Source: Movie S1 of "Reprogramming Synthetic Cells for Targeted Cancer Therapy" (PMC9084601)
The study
The authors make non-dividing, chromosome-free E. coli BL21(DE3), either normal-sized SimCells or small mini-SimCells (100–400 nm, from a ΔminD strain), display nanobodies on their surface, and test them in vitro on human colorectal cancer cell lines.

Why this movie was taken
To follow Caco2 cells (high in the tumour antigen CEA) after 2 h with the bacteria (about 300 per cell), three washes and fresh medium with ethidium homodimer. Top left: SimCell C43 (anti-CEA nanobody); top right: minicell C17 (anti-CEA); bottom left and right: SimCell and minicell with CYT, a control nanobody against a viral spike protein. The movie opens in brightfield (T = 0), then shows fluorescence. Green: sfGFP made by the SimCells or minicells. Red: ethidium homodimer, a membrane-impermeable nucleic acid dye that stains nuclei of cells with a compromised membrane. One image every 5 min for 5 h, 10× magnification, no temperature or CO2 control; clock in hh:mm:ss. Scale bar 100 µm.

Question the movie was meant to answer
Do the green and red signals change over the 5 h after washing, where and when, and do the four conditions differ?

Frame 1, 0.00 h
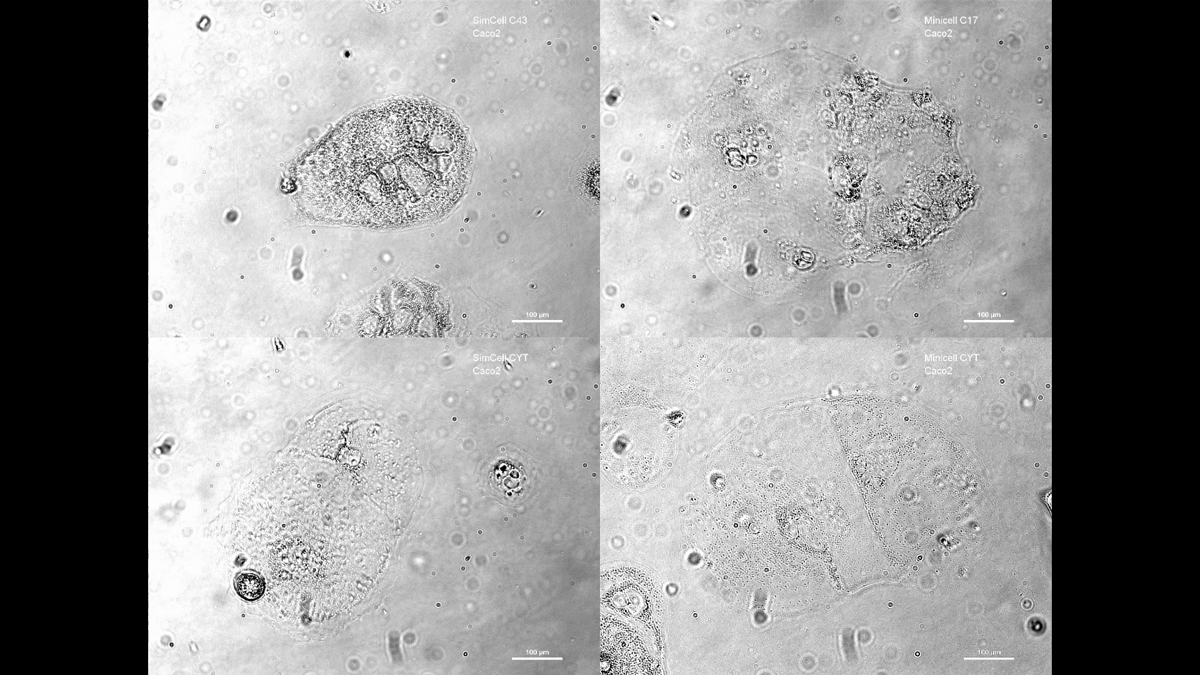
Caco2 cells are colorectal cancer epithelial cells that grow as cohesive islands, held together by junctions, with the tumour antigen CEA anchored to their outer membrane, mainly on the apical face in polarised cells. The SimCells and minicells lack a chromosome, so they cannot divide, but they still carry ribosomes, enzymes and the sfGFP they made. Anti-CEA nanobodies (C43, C17) should tether them to the cancer cell surface through many bonds at once, so they resist washing; the CYT nanobody has no intended target here and reports nonspecific sticking. sfGFP will show where bacteria remain, and ethidium homodimer will mark nuclei only where a membrane has failed.

After two hours of contact and three washes, the Caco2 cells are still attached as islands with continuous margins. The C43 island is compact and densely granular, with pale, dark-bordered compartments, possibly vacuoles or fluid-filled spaces between cells. The C17 and both CYT islands are mostly flatter and thinner, with local granular or vesicle-rich patches. The granules could be bound bacteria or the cells' own texture; brightfield at 10× cannot separate these, and single minicells are too small to resolve. Membrane integrity is also unknown yet, and the islands already differ in shape, which limits later comparison.

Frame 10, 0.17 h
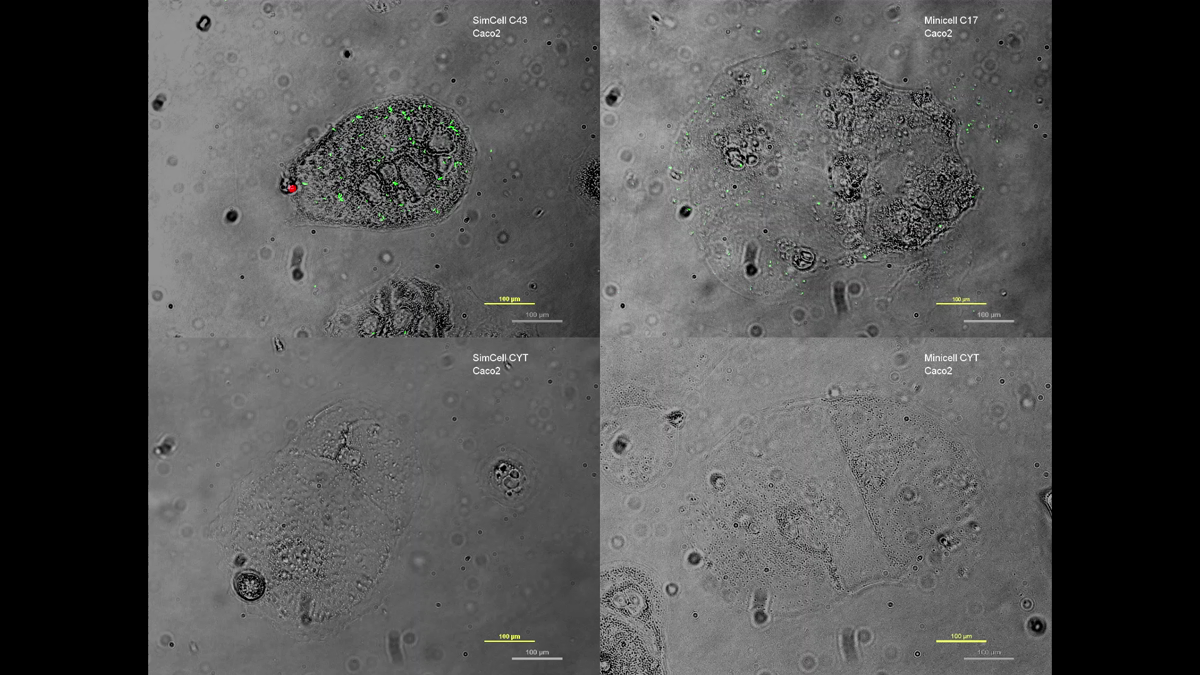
The anti-CEA bacteria have held on through the washes while the controls have not. With fluorescence now displayed, sfGFP marks many short rods and clumps across the C43 island, with a few on its neighbour and almost none on bare substrate, as expected if several nanobody–CEA bonds anchor each SimCell. C17 minicells appear as smaller, sparser dots, mostly over the thin part of the island and its margins. Some lie just beyond its visible edge, so not every minicell is clearly cell-bound. Neither CYT island shows sfGFP, which supports nanobody-dependent retention, provided the control strains are equally bright.

Most granules seen at the start carry no sfGFP, so they are probably the Caco2 cells' own texture. Ethidium marks one nucleus, in the small rounded cell at the C43 island's tip. The brightfield layer is still the opening picture, so fluorescence and cell shape belong to one moment: that cell was already rounded and leaky when recording began, and its damage may be unrelated to the bacteria. Elsewhere nuclei exclude the dye, so two hours of contact and three washes have left most membranes intact.

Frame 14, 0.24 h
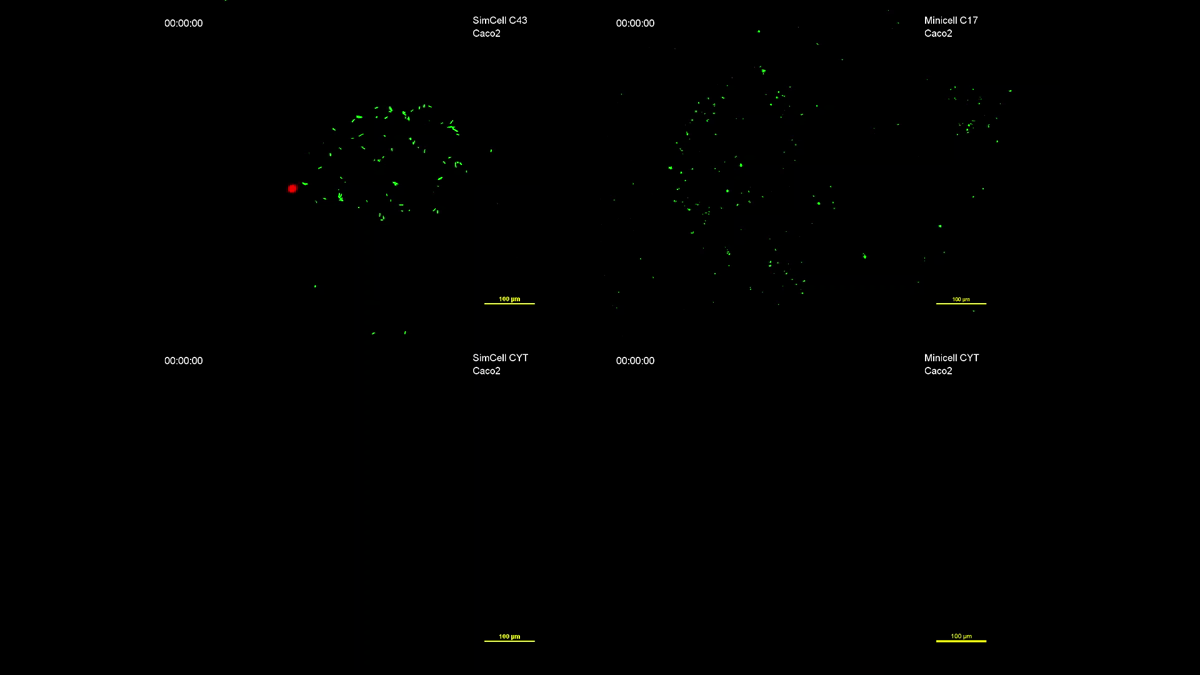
No biological time has passed. The movie's clock reads 00:00:00, and the SimCells and the single ethidium-stained nucleus sit where they did before; only the brightfield layer is gone, so this is the baseline.

C43 SimCells, some 60 rods and small clumps, trace the island's footprint, as expected if CEA on the cancer cells holds them. That is far below the dose of 300 per Caco2 cell, so most were probably washed away or are not detected. C17 minicells are more numerous than they looked under brightfield: they are sparser per area than C43, but not fewer in total. They lie mainly over the island's thin part, with few over its thick part, perhaps because CEA or access varies, or because thick regions are out of focus. A scatter beyond the margin suggests some bind the substrate or unseen thin cell edges.

Both CYT fields show neither sfGFP nor ethidium, so any later signal there would be new.

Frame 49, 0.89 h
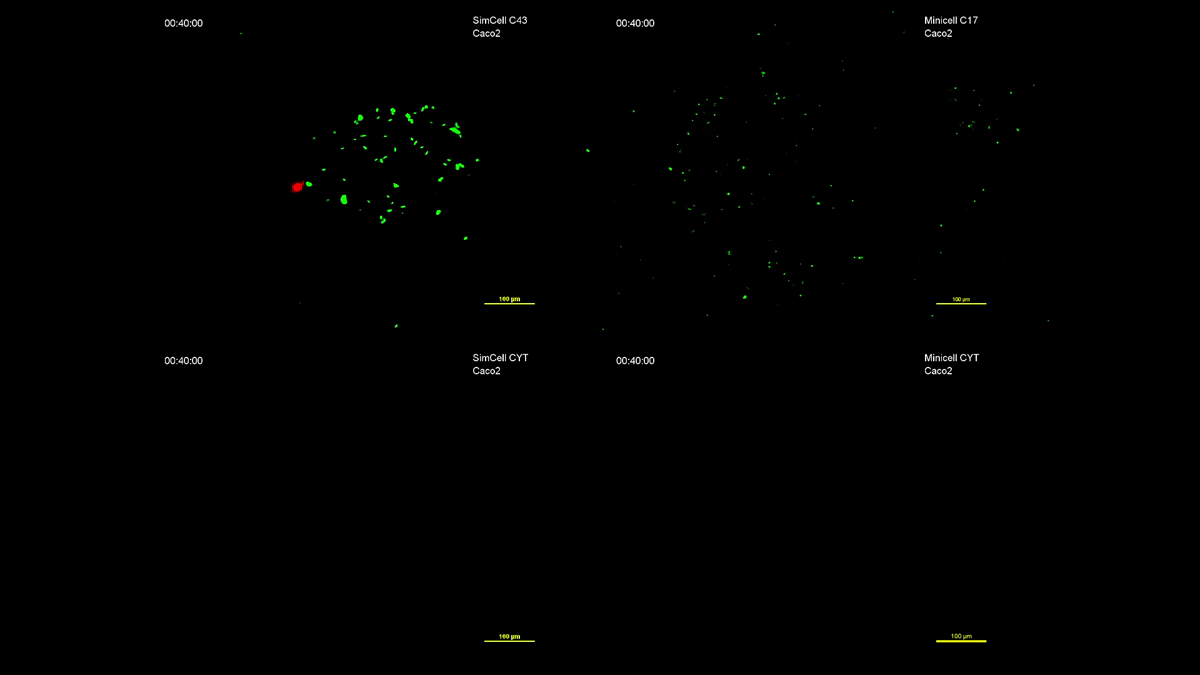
The C43 SimCells stay anchored to the Caco2 island for 40 minutes, and most gain sfGFP area. About two-thirds of the bodies there enlarge by more than 30%, the clumps most obviously, although their number does not rise. Because SimCells cannot divide, swelling, continued sfGFP production, local clumping or defocus could explain this. Growth of a few bacteria that kept their chromosome is also possible, but enlargement this widespread fits a few contaminants poorly. Off the island, bacteria wander by tens of micrometres, so firm hold depends on the cancer cells.

C17 minicells keep much of their pattern. Their dots dim over the first 15 minutes, recover by about 0:35 and begin to dim again, which a changing focus explains better than release or bleaching.

Ethidium still marks one nucleus, now slightly larger with a small projection, which probably reflects further breakdown of that cell. This nucleus has shifted roughly 10 µm toward the island, perhaps as the tip retracts, while the SimCell beside it has moved little beyond a slow slide of about 5 µm shared by the whole bacterial pattern. Both CYT fields remain empty.

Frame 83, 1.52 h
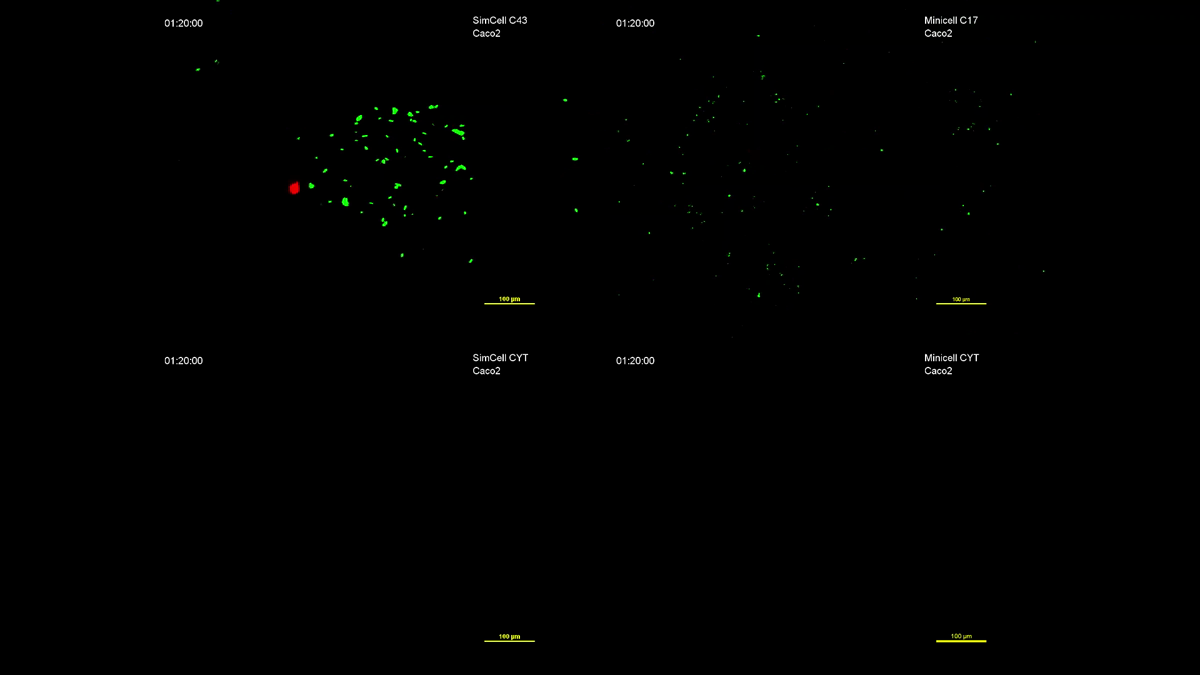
The anti-CEA grip holds for another 40 minutes. C43 SimCells keep nearly the same arrangement on the Caco2 island, while bacteria off the cells keep moving: three beyond the island drift the same way together by tens of micrometres, probably carried by medium flow.

At 1:00 the finest rods dim in both C43 and C17 fields, then return in place within five minutes, which points to focus rather than release. With rods sharp again at 1:20, some large SimCell bodies look thinner, so part of the earlier swelling was probably defocus. Yet about the same number of bodies as at the start now covers roughly 70% more sfGFP area. A real gain per body, through swelling, more sfGFP or bacteria packed into clumps, therefore remains possible, and dividing contaminants are not excluded. C17 minicells show no matching gain.

Ethidium still marks only one nucleus. The gap between it and its nearest SimCell has widened by about 10 µm, reversing the earlier inward shift; the dead cell may be loosening from its neighbours. No other Caco2 nucleus clearly admits dye, so bound bacteria have not caused detectable new membrane failure. Both CYT fields stay empty.

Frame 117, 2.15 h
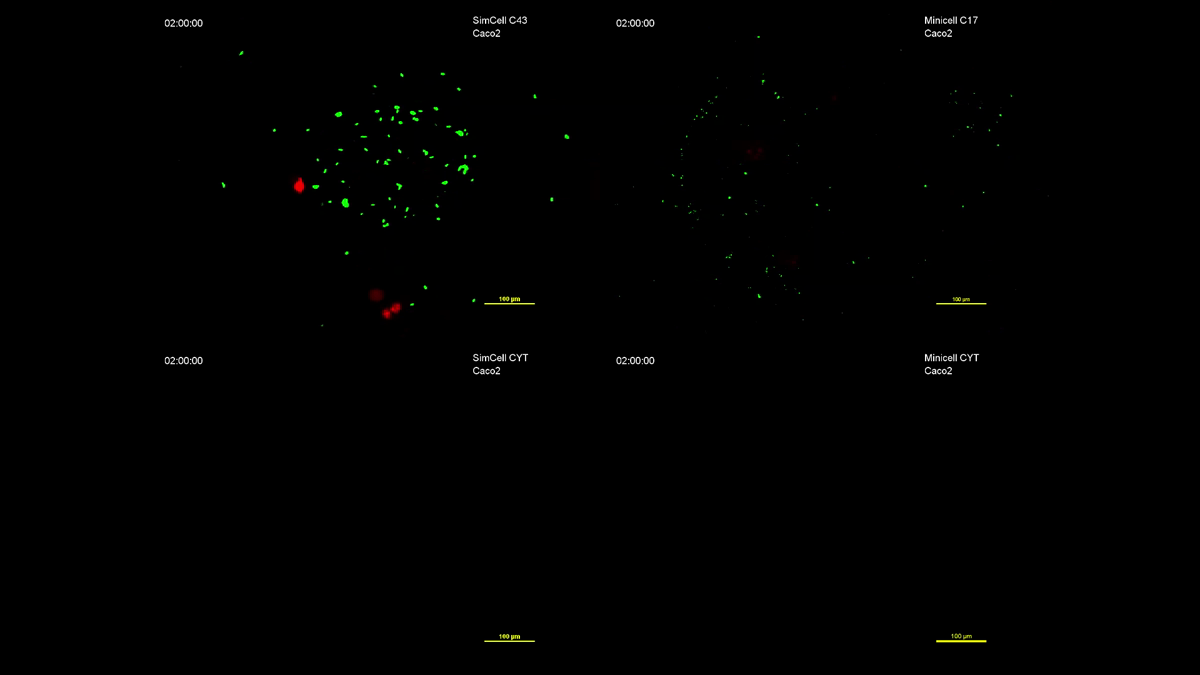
Membrane failure now spreads in both anti-CEA fields and in neither CYT field. In the C43 field, ethidium enters three nuclei well outside the main SimCell cluster: barely visible from about 1:30, they brighten in place until 2:00, two of them fastest. Gradual filling suggests membranes becoming leaky, though dead cells coming into focus could add to it. C17 cells show two dim ethidium patches that have risen steadily in fixed places since about 1:30, so slow dye entry is likely there too.

Death does not follow bound bacteria. The new C43 nuclei have only an occasional passing SimCell nearby, while densely covered cells still exclude dye. In C17, the central patch has few minicells near it and the other has several, but none lies directly over either. A diffusible factor or uncontrolled temperature and CO2 could contribute, though the latter should also affect the controls.

Most C43 SimCells stay anchored, but several at the margin move outward by tens of micrometres, through release or spreading of the cells beneath. Off-island bacteria now move in different directions, so uniform flow, suggested earlier, is not enough.

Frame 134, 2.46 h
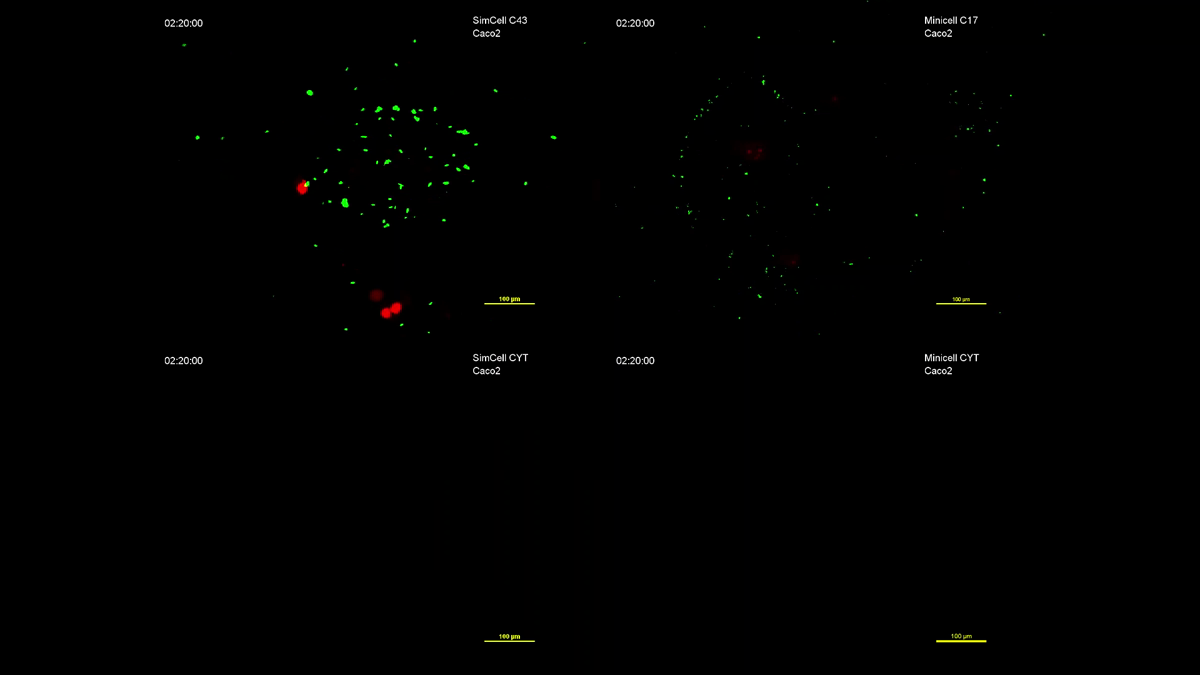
Membrane failure deepens in the Caco2 cells already affected more than it spreads. In the C43 field, two of the three newly stained nuclei fill to strong, rounded ethidium signal, gaining about 80% in 20 minutes, while their neighbour stays dim, so adjacent cells differ in how leaky they are or how well they are in focus. In C17, the central patch, which holds paired bright spots, doubles its signal, so dye is really entering there, though still weakly. Both CYT fields remain empty.

C43 SimCells over the island mostly hold, but a large margin clump breaks into smaller pieces and another travels about 70 µm away. This looks like loosening of contacts between bacteria or to the cells. Nearly all off-island SimCells shift toward the side of the first dead cell, some by over 100 µm, so slow medium flow again looks likely, and last note's outward movement need not mean cell spreading. One SimCell cluster now overlaps that dead cell, long after its membrane failed, so this contact cannot have caused its death.

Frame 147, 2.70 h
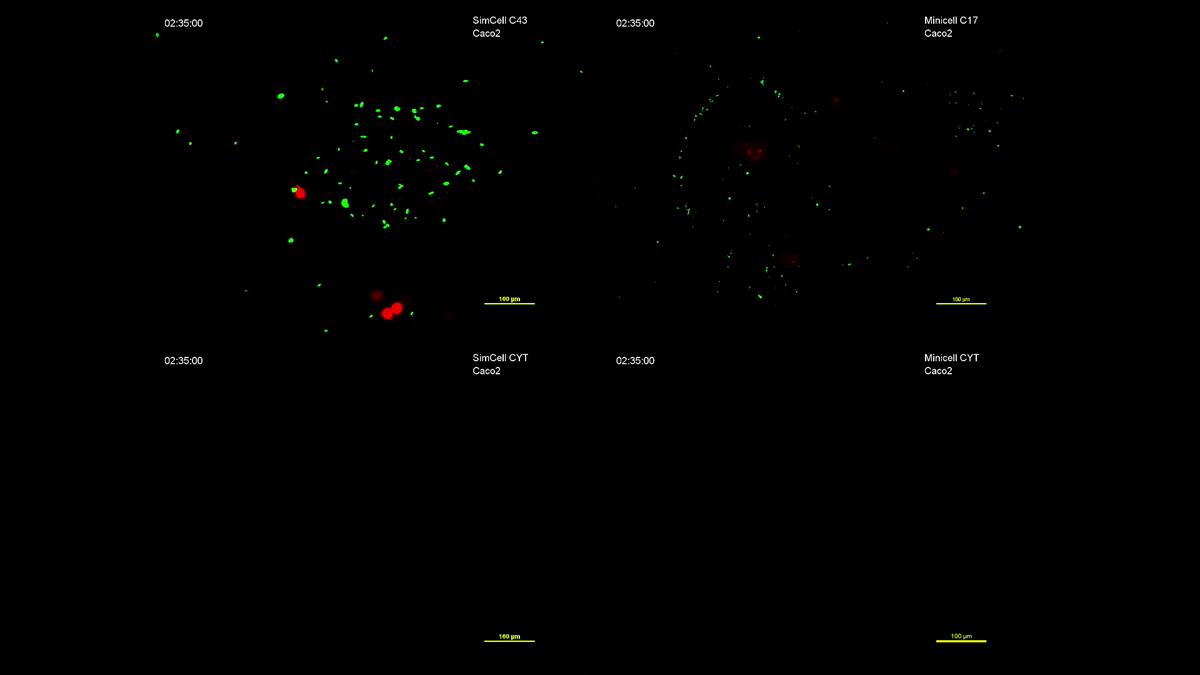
The medium, not bacterial attachment, seems to set which SimCells move. Off-island C43 SimCells all drift toward the dead-cell side by roughly 35–65 µm in 15 minutes, while most rods on the Caco2 island and its largest clump stay put, as expected if many nanobody–CEA bonds resist a weak current. At the far margin a rod separates from a clump and drifts about 35 µm the same way, so some contacts still yield.

The cluster over the first dead cell crosses to its outer edge, so that overlap was mostly passage, not firm capture. It moves more slowly than most free SimCells, perhaps because it sticks briefly; the dead cell also shifts slightly. SimCells likewise pass the strongly stained nuclei without stopping.

Membrane failure continues at different rates. The two bright C43 nuclei gain only about a fifth more ethidium and their neighbour stays dim, while C17's central nuclei gain nearly half and those near its lower and upper margins also rise, from a lower level. Both CYT fields stay empty.

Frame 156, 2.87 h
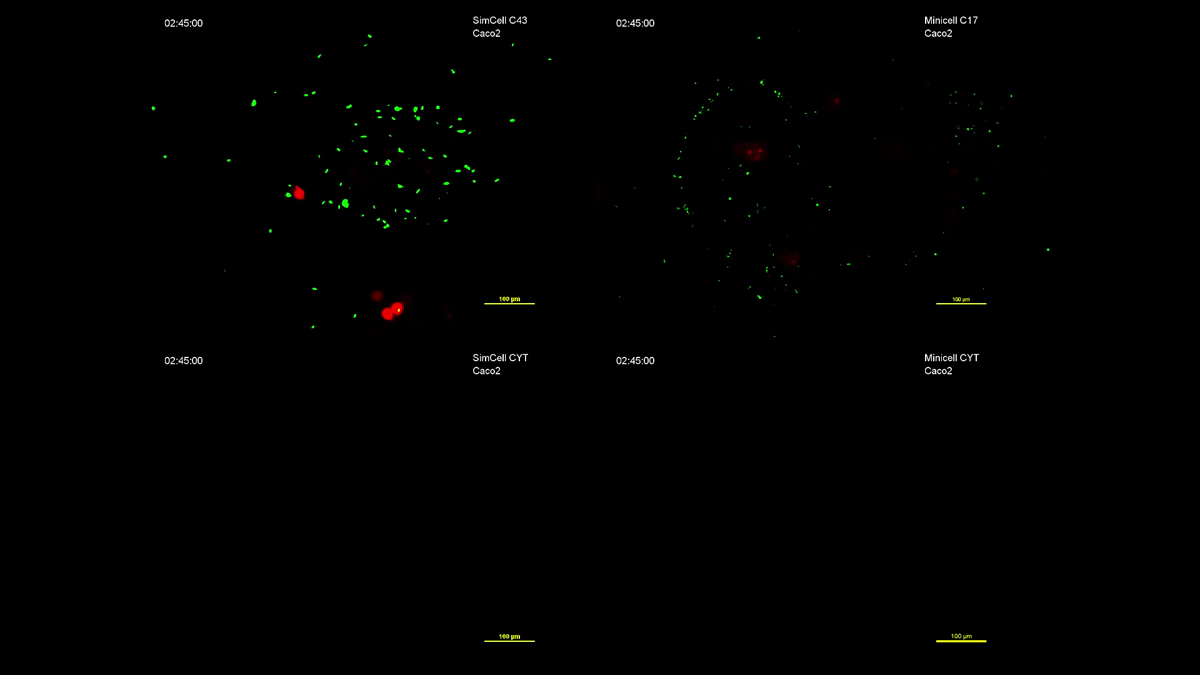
The nanobody–CEA grip still holds most C43 SimCells, but SimCells at the island's edge are yielding to the current. Free SimCells keep drifting toward the dead-cell side by about 25–55 µm in 10 minutes, while rods over the island barely move. A pair on the margin separates and at least one rod is carried off, and the elongated clump at the far edge breaks into shorter pieces. Edge bacteria probably have fewer bonds, or are held only by other bacteria.

The cluster that crossed the first dead cell slides off its edge but stays close beside it, creeping only about 15 µm, which fits brief sticking. Another SimCell drifts onto one of the bright nuclei, long after that nucleus took up dye, so contact again follows membrane failure.

Ethidium rises by about a tenth in the bright C43 pair and a third in C17's central nuclei. Faint fixed spots also become detectable within the C43 island, beneath its SimCells, possibly the first slight leaks in covered cells. Most C17 minicells hold, while a few free ones drift opposite to the C43 drift, so each field probably has its own local flow. Both CYT fields stay empty.

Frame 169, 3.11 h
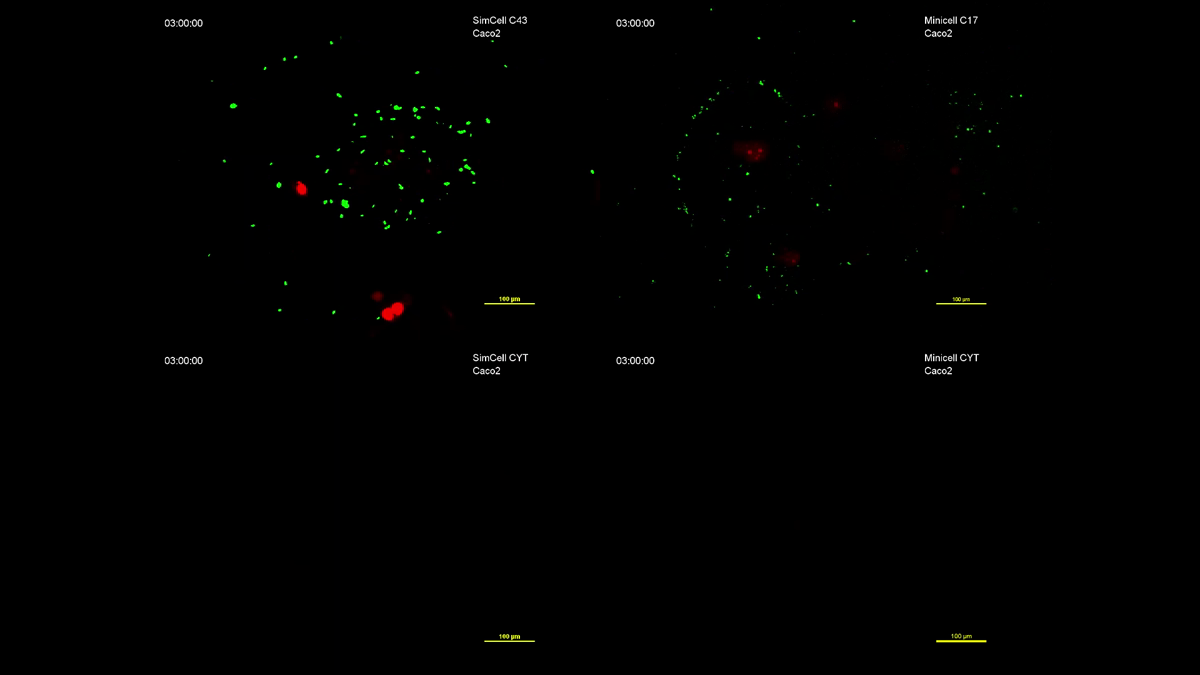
The drift of free C43 SimCells continues toward the dead-cell side, but more slowly, mostly 30–55 µm in 15 minutes. Rods over the island's interior and the largest clumps stay in place, while a few at its margin shift by about 30 µm, so the weakest attachments keep failing at the edge. Two SimCells arriving from beyond the far margin stop just short of or at it, where they could rebind.

The SimCell seen over a bright nucleus crosses to the pair's far edge in five minutes, then stays for ten while a nearby SimCell moves on. It has probably stuck to a damaged cell, by CEA or nonspecifically; contact again comes after dye entry. The cluster beside the first dead cell separates from about 2:50, still lagging the free bacteria.

Ethidium keeps entering C17 nuclei: the central ones gain about a third, and one near the upper margin gains faster. The bright C43 pair rises by under a tenth. Their dim neighbour is shrinking at unchanged brightness, so its nucleus may be condensing or losing DNA. Most C17 minicells hold; both CYT fields stay without clear signal.

